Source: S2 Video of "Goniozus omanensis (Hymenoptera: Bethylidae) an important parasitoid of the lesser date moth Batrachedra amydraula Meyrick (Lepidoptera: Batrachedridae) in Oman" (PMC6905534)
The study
The authors examine the morphology, DNA sequences and life history of a small wasp (females about 1.7 to 2.8 mm long) whose larvae feed externally on caterpillars of the lesser date moth, a pest of date palms in Oman. The wasp is also reared in the laboratory on other moth hosts.

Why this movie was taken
It accompanies the life-history section and is captioned as mating behaviour. It is a single-panel colour recording of live, dark-bodied adults at low magnification on a pale background, with no fluorescent marker and no stated treatment. The paper says the sexes look similar, but the tip of the metasoma (the rear body section) is more pointed in females and less acute in males. The video was edited; framing or magnification may change. Many frames are repeats (about 467 distinct of 1865). Frame interval, duration and recording conditions are not stated, and no clock is visible in the frames seen. A bar at lower right reads "200"; its unit is not legible and its calibration is uncertain.

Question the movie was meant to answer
How do adults of this wasp behave towards each other, and how are their bodies positioned, during mating?

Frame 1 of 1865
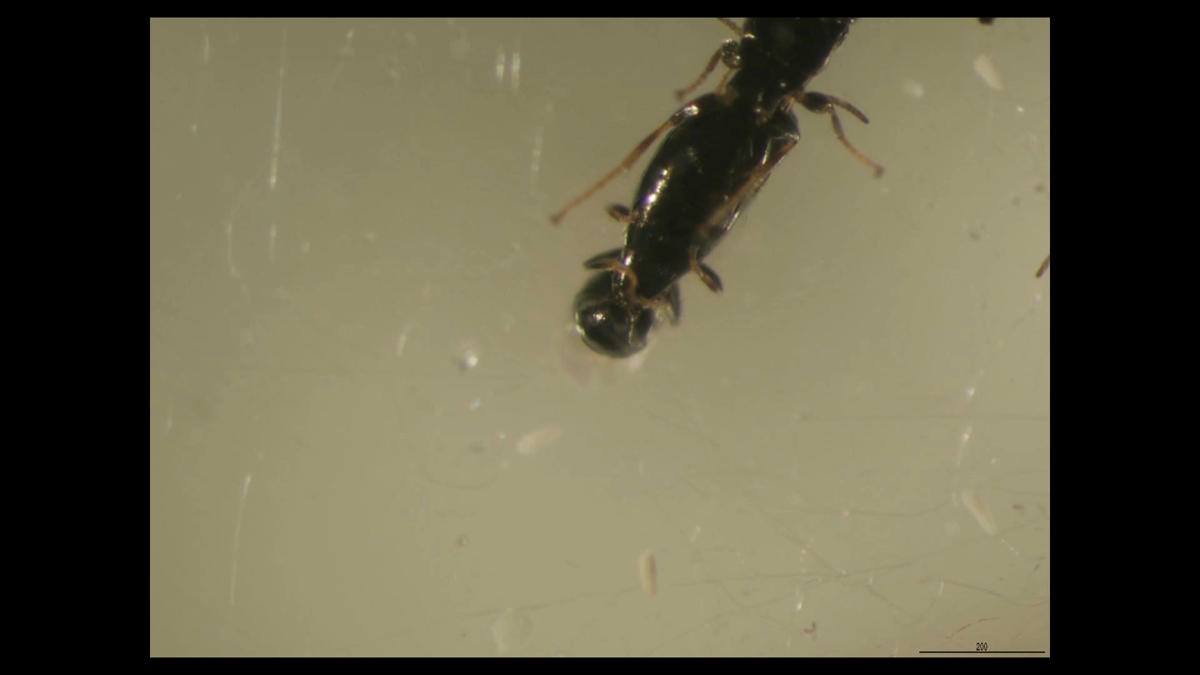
The system is a pair of adult *Goniozus omanensis*, a small parasitoid wasp. Each has a head with antennae, a mesosoma carrying the legs and wings, and a glossy metasoma joined at a narrow waist and housing the genitalia. In other *Goniozus*, males typically emerge slightly before females and often mate with sisters from the same brood. In such haplodiploid wasps, a female stores sperm in her spermatheca; fertilised eggs become daughters and unfertilised eggs sons. Mating therefore allows her to produce daughters, the sex that attacks caterpillars. The movie asks how partners approach, hold and align their bodies so that the metasomal tips can couple.

The wasps already seem to be in close contact. One wasp's long, tapering metasoma extends back from a mesosoma cut off by the frame edge, with its legs splayed. Its tip lies against a rounded, dark body part flanked by short, bent appendages, which probably belong to a second wasp largely hidden beneath or behind it. That could be a mount or early coupling, but a single still cannot show genital union, and overlapping parts of one animal are not excluded. The metasomal tip is too obscured to assign sex, so I leave male and female open.

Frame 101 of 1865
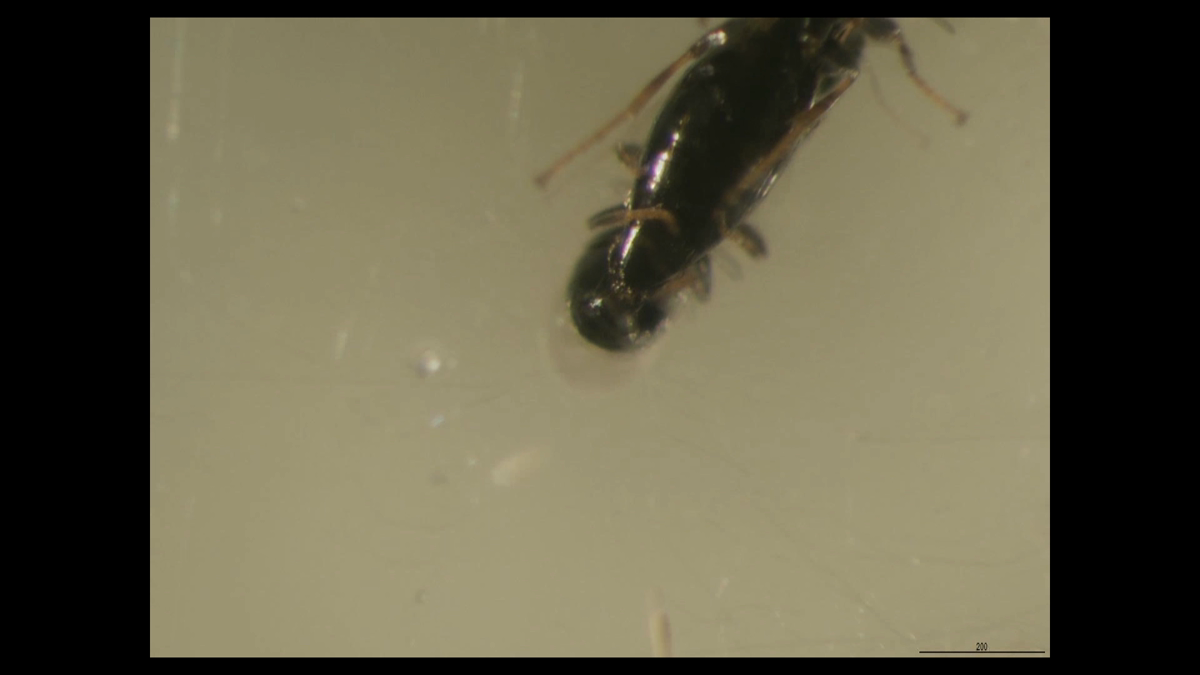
The pair holds still, with the main change where the second wasp grips its partner. The first wasp keeps both splayed feet planted: once the increase in magnification is allowed for, they and the rounded body have hardly shifted, so the animals are not walking or separating. Late in the interval, the second wasp moves a slender leg segment. At first it hooked over near the partner's metasomal tip; now it lies straighter and slightly farther forward across the metasoma, while the rounded part seems to roll a little against the tip.

Wasp legs arise from the mesosoma, so these short appendages at the far end of the metasoma almost certainly belong to a second animal, making the one-animal reading I left open unlikely. The second wasp is probably adjusting a clasp, using the legs to steady its body while the metasomal tip, perhaps curled under, is aligned. Genital coupling itself remains hidden, and sex is still unassigned.

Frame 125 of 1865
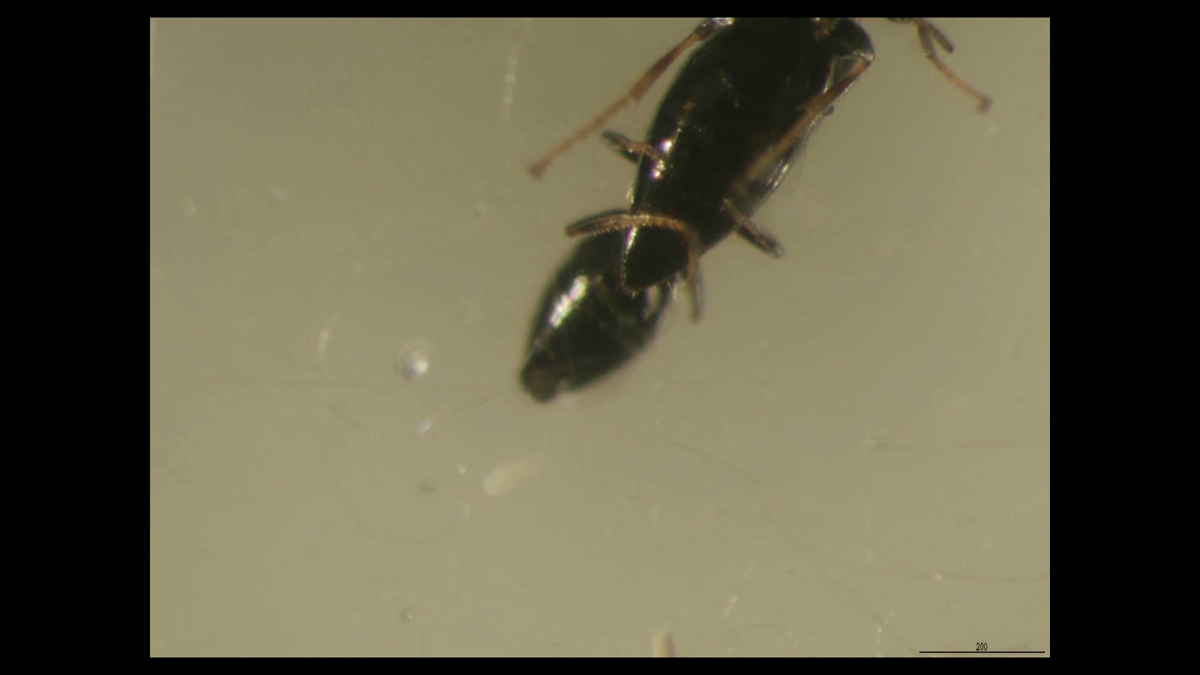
The second wasp uncurls its metasoma while keeping hold of its partner. What looked like a rounded body part was evidently the bend of this metasoma, folded so that its tip was hidden. The wasp first loosens the bend slightly, so that a brownish patch opens beside the partner's bristly tip. It then extends the metasoma almost straight behind the pair, with a small brownish knob projecting from its blunt end, free of the partner. Blended frames hide the true speed of this change.

Metasomal muscles probably release the flexion that brings the genitalia forward to the partner's opening. The knob is already out as the metasoma swings back, so it is probably the male genital capsule, everted during the curl. The tips are no longer joined, if they were before: this could be withdrawal after coupling or a pause between attempts. The bristly leg still crosses the partner's metasoma and the other legs reach out along its sides, while the partner's splayed near foot stays planted, so the clasp outlasts the curl. The knob and curling role suggest the clasping wasp is the male.

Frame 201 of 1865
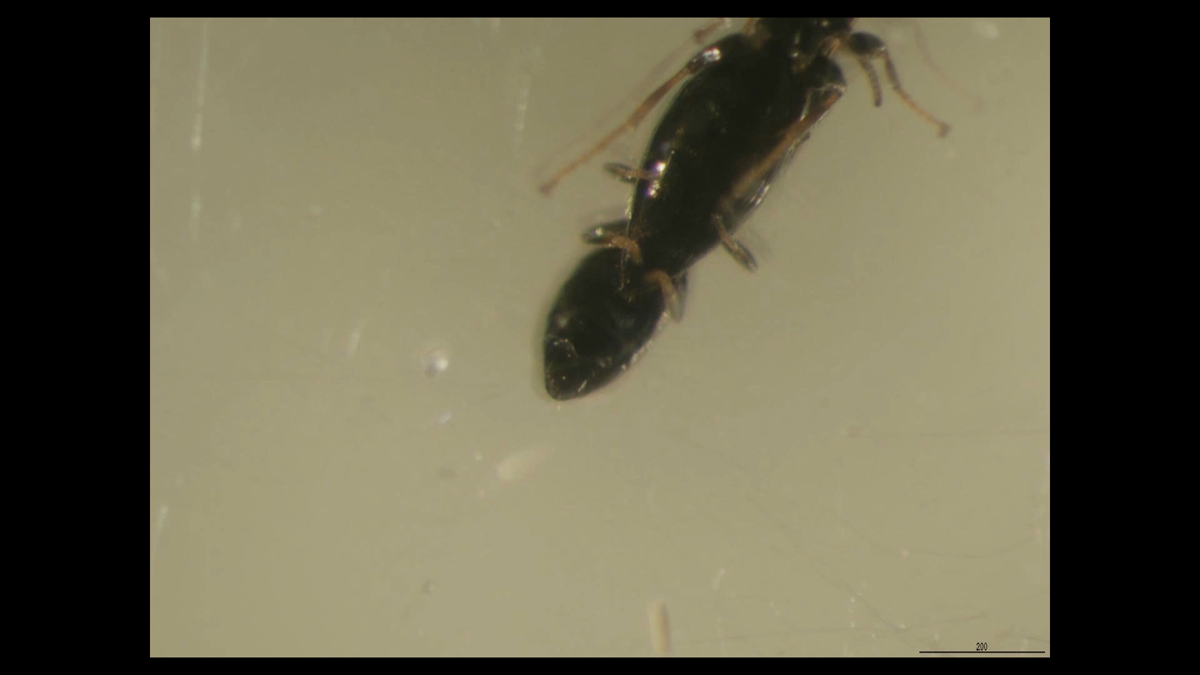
The second wasp draws its exposed genital end back in while its metasoma stays extended and its clasp holds, so the uncoupled pause continues. The brownish knob stays out at first and shows two parted edges, then disappears fairly abruptly, leaving a smooth, blunt outline. Muscles of the last segments are probably retracting the genital capsule, and the parted edges would fit the paired claspers of male genitalia, although end segments telescoping shut could look similar. The metasoma still reaches well behind the partner's tip, so this is not a new curl.

The clasp then changes more gradually. The bristly leg that crossed the partner's metasoma shortens into a hook at one edge, while another leg bends inward on the opposite side. Gripping both sides of the tip probably centres the two abdomens. The partner keeps its splayed feet planted and does not visibly resist. Beside its waist a dark, segmented antenna, probably the second wasp's, swings inward past the partner's planted leg and points down along its body.

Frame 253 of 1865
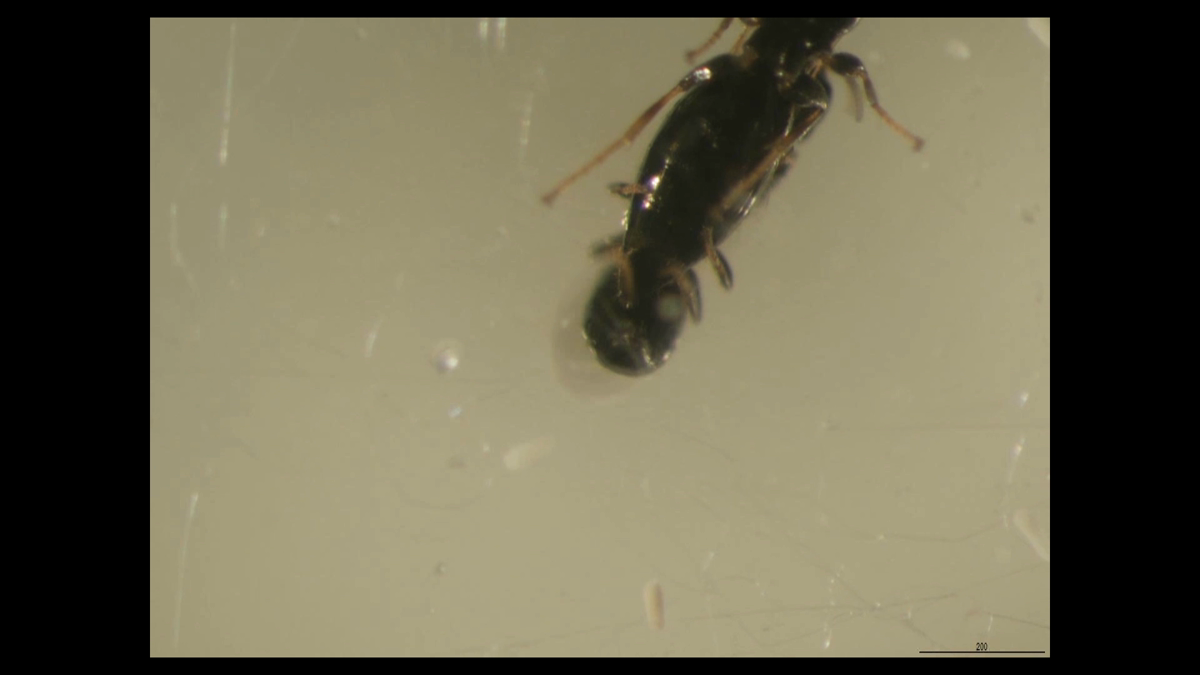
The second wasp folds its metasoma under again, tightly, after a burst of movement by its rear legs. It first holds its clasp, with the metasoma still long and bluntly pointed and only slightly shifted. A tarsus then reaches back along its own metasoma, which swings a little to one side, and the legs next arch across the partner's tip before returning to hooks on either side. As the legs settle, the metasoma shortens quickly into a compact, rounded bend.

Flexor muscles are probably swinging the genital end toward the partner's opening while the legs hold the two tips in line. The reaching leg may instead have been grooming, and coupling stays hidden. No genital knob shows at the blunt end before the fold, so the capsule was probably still withdrawn when the curl began. The partner's feet remain planted, with no visible resistance.

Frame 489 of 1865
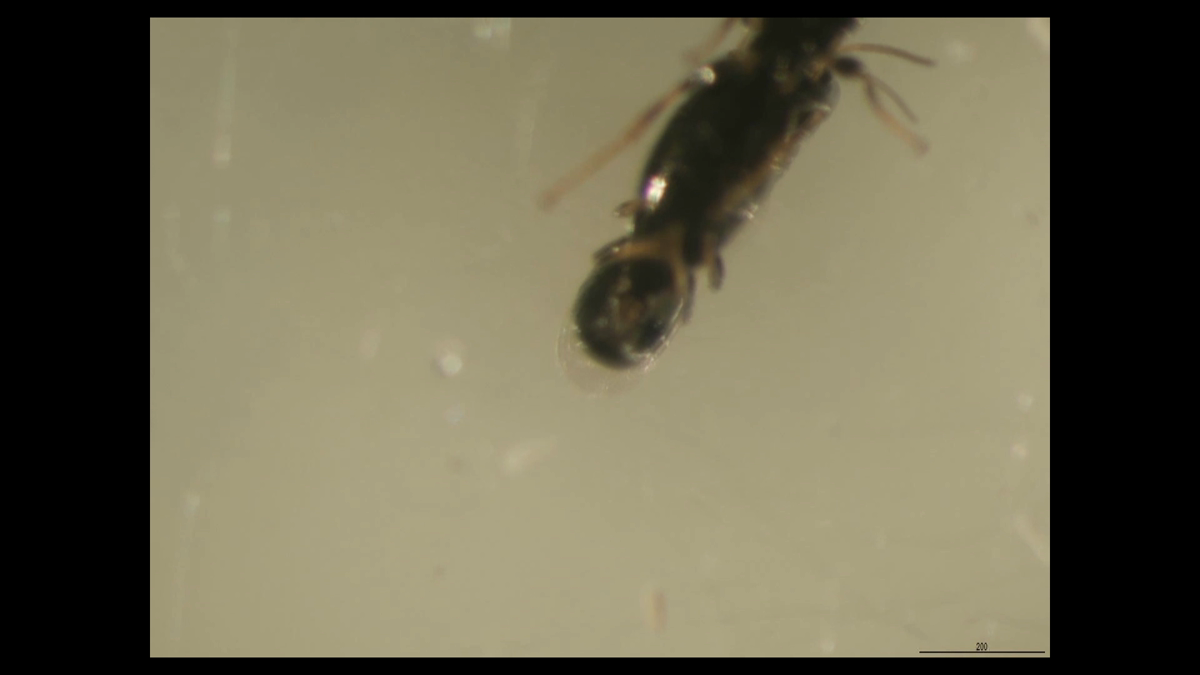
The second wasp now holds its curl instead of releasing it, but it seems to be positioning its genital end rather than coupling steadily. The bend stays rounded and rocks, and from about midway a brownish, rounded structure lies open to view inside it, next to the partner's tapering tip. It is probably the exposed genital end, brought close but not clearly seated against the partner. Meanwhile the wasp's rear tarsi reach across the partner's tip, cross, then settle into a closed band around it, probably bracing the two tips for union.

Early on, a dark part of the second wasp, probably head or mesosoma, bulges from beside the partner near its waist, then draws back. A slender, dark antenna repeatedly swings forward, outward and down there; the two appendages visible at the end are successive positions of this one antenna, blended together. It may be sensing or stroking the partner, though contact isn't visible. The partner's feet stay planted, so it tolerates the shifting.

The pale halo persists beside the bend throughout, so it is probably a reflection or shadow.

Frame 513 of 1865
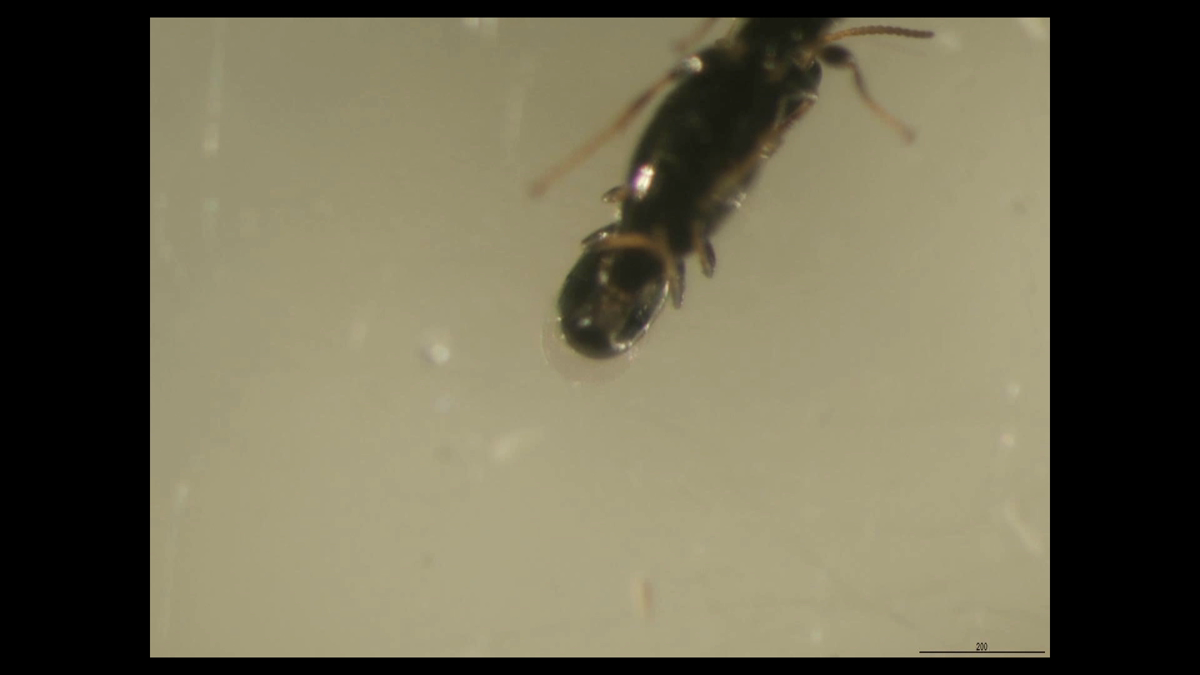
The second wasp keeps its metasoma curled and its rear legs closed around the partner's tip, so the positioning continues. The pale leg still arches across the junction, with hooked segments braced on both sides, and neither the grip nor the length of the bend changes clearly. The brownish genital end remains exposed inside the bend beside the partner's tip, blurred by refocusing. It therefore does not look fully seated, which fits an attempt to align better than settled coupling, and no rhythmic pumping is evident.

The active part is at the other end, beside the partner's waist. A single slender antenna swings forward there in steps, from its lowered position to well out in front, leaving faint blended traces of where it was. Its beaded segments confirm that it is an antenna. It probably belongs to the second wasp, which may be sensing or stroking its partner while its abdomen stays anchored. The paler, jointed leg next to it stays planted, as does the partner's opposite leg, so the partner probably remains passive.

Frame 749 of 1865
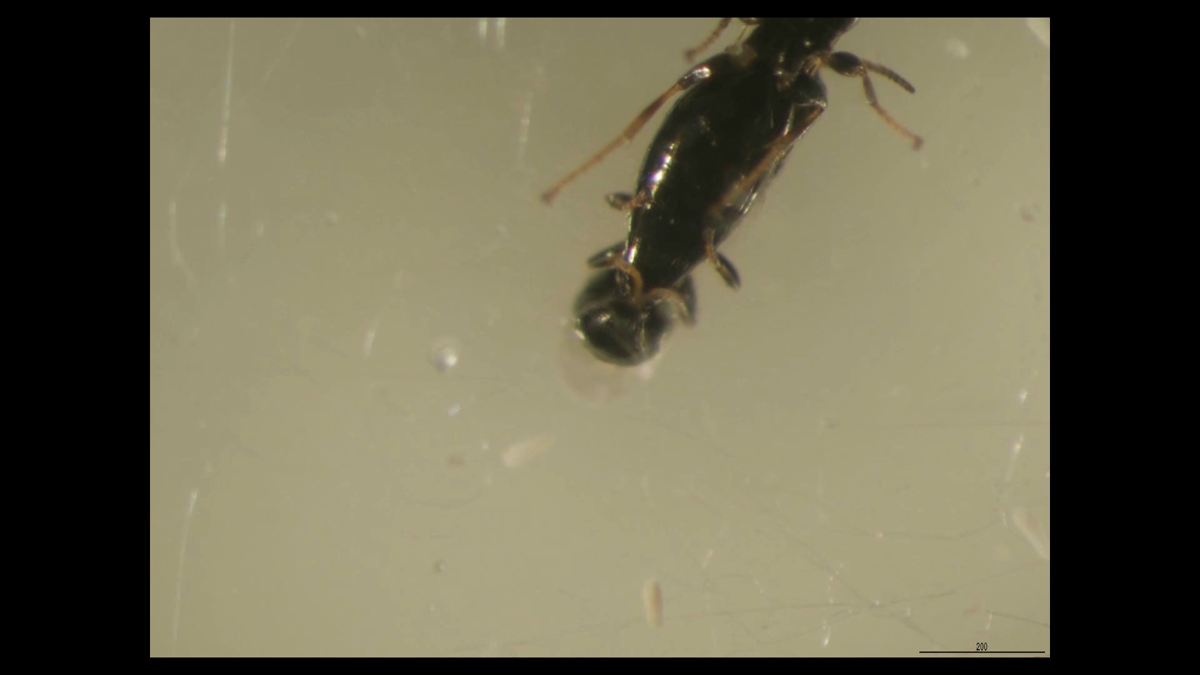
The second wasp tightens its curl and appears to seat its genital end against the partner, then holds it there while its rear grip moves closer to the junction. Early in the interval the bend becomes more compact and the brownish structure exposed inside it disappears, so the curled end closes up against the bristly rim of the partner's tip. The arrangement then barely changes and resembles the one at the start of the movie. Stronger flexion bringing the genitalia together would explain it, so this is the best candidate yet for genital coupling, although the union itself is hidden and a tight but unsuccessful attempt would look similar.

The rear tarsi first form a band across the partner's metasoma. The band straightens, then late in the interval slides toward the tip and parts, leaving each tarsus hooked inward from its own side, close to the bend. The next pair of legs stays clamped farther forward. One pair probably anchors the body while the other fine-tunes the fit of the tips.

The antenna angles down early, then stays nearly still, so its earlier activity has subsided as the tips settle. The partner's feet remain planted, with no visible resistance.

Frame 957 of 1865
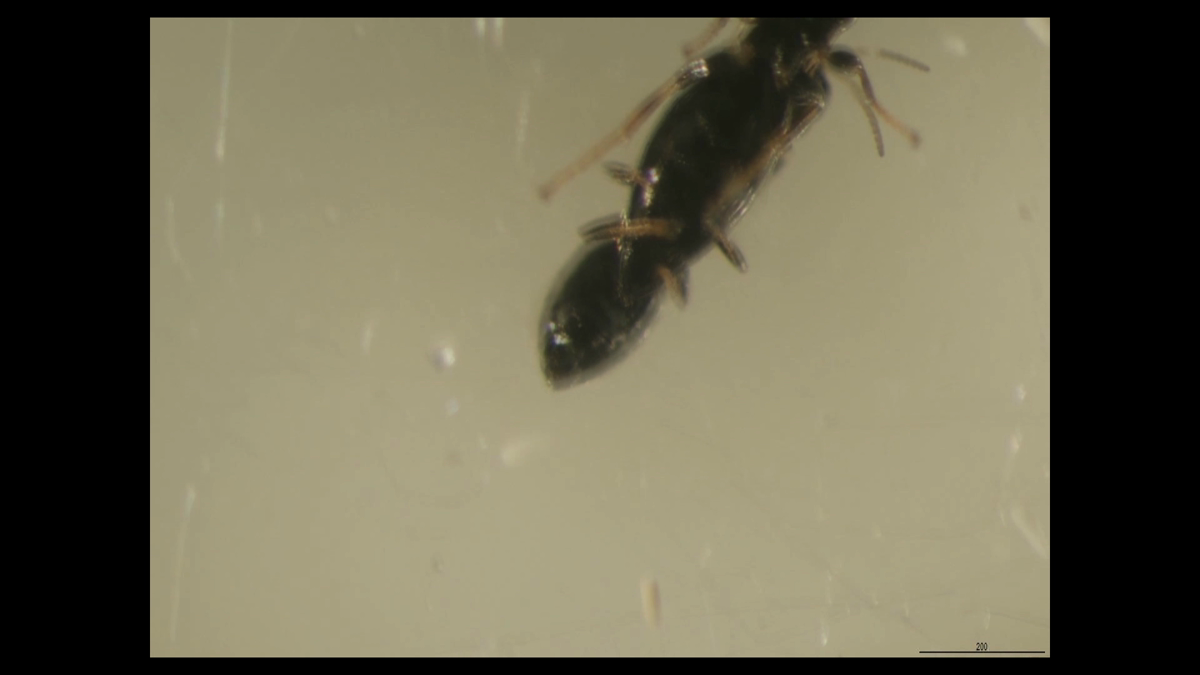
The second wasp ends the long curl and straightens its metasoma with its genital end still everted, but keeps its legs on its partner, so genital contact, if it occurred, is over for now while the clasp persists. The tight curl holds at first. Then one rear tarsus shifts forward and lies flat across the partner's metasoma as the bend loosens, and a brownish patch opens again beside the partner's tip. The metasoma next swings out behind the pair abruptly, carrying a brownish, notched knob at its blunt end. The knob is drawn in soon afterwards, while the metasoma stays extended.

The knob is probably the male genital capsule, just withdrawn from the partner or from a failed attempt; its muscles then retract it. Its exposure straight after the hold makes coupling more plausible, but sperm transfer is not visible. With the partner's narrow tip now lying clearly over the blunter metasoma, the evidence favours a male clasper and a female partner.

The antenna rises as the bend loosens, drops as the metasoma swings out, then beats outward and back, so sensing or stroking probably resumes. The partner's feet remain planted. The halo disappears with the bend, which fits a reflection or shadow.

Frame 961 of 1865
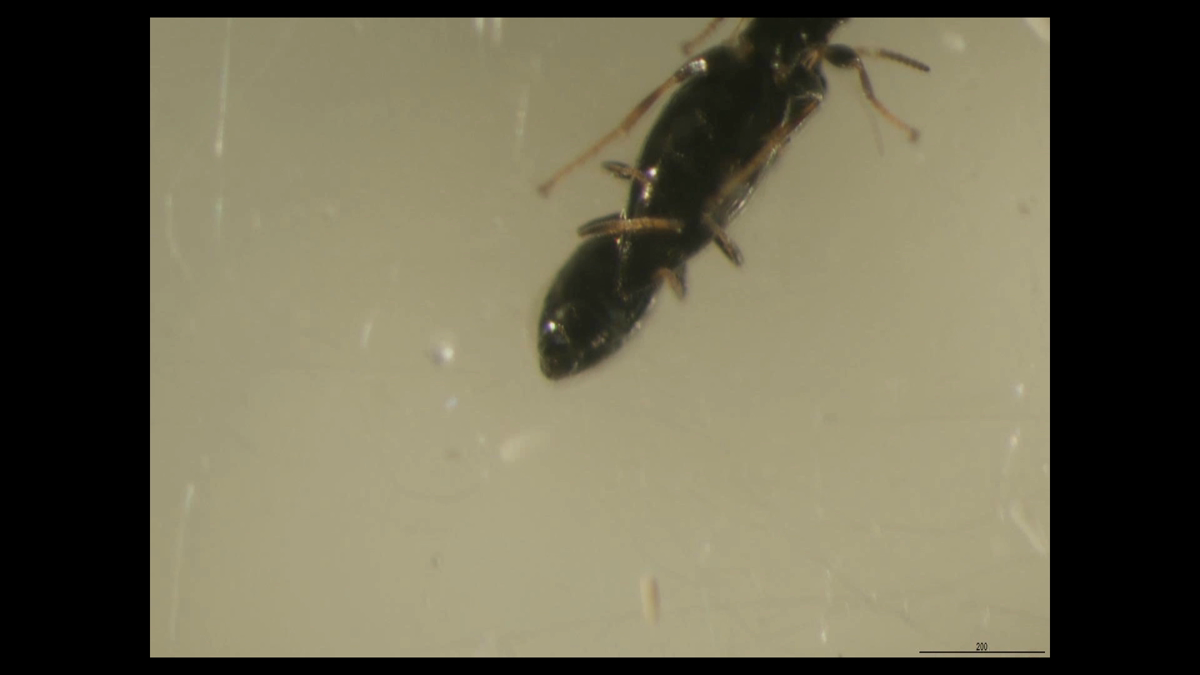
The second wasp keeps its metasoma extended and its clasp closed, so this is a brief pause after the curl rather than a dismount. One rear tarsus still lies across the partner's metasoma and the other legs stay hooked along its sides, while the partner's feet remain planted. The exposed blunt end draws in very slightly relative to those legs. Small telescoping or downward bending of the last segments would explain that, but the change coincides with refocusing and blended frames, so I would not call it a new curl. With its end free, the genitalia are not coupled here.

The clearest movement is in the antenna beside the partner's waist, which swings outward from its lowered position, leaving only a faint blended trace of the old one. Resumed antennal movement while the clasp holds supports renewed sensing or stroking, probably between attempts, though its contact with the partner isn't visible.

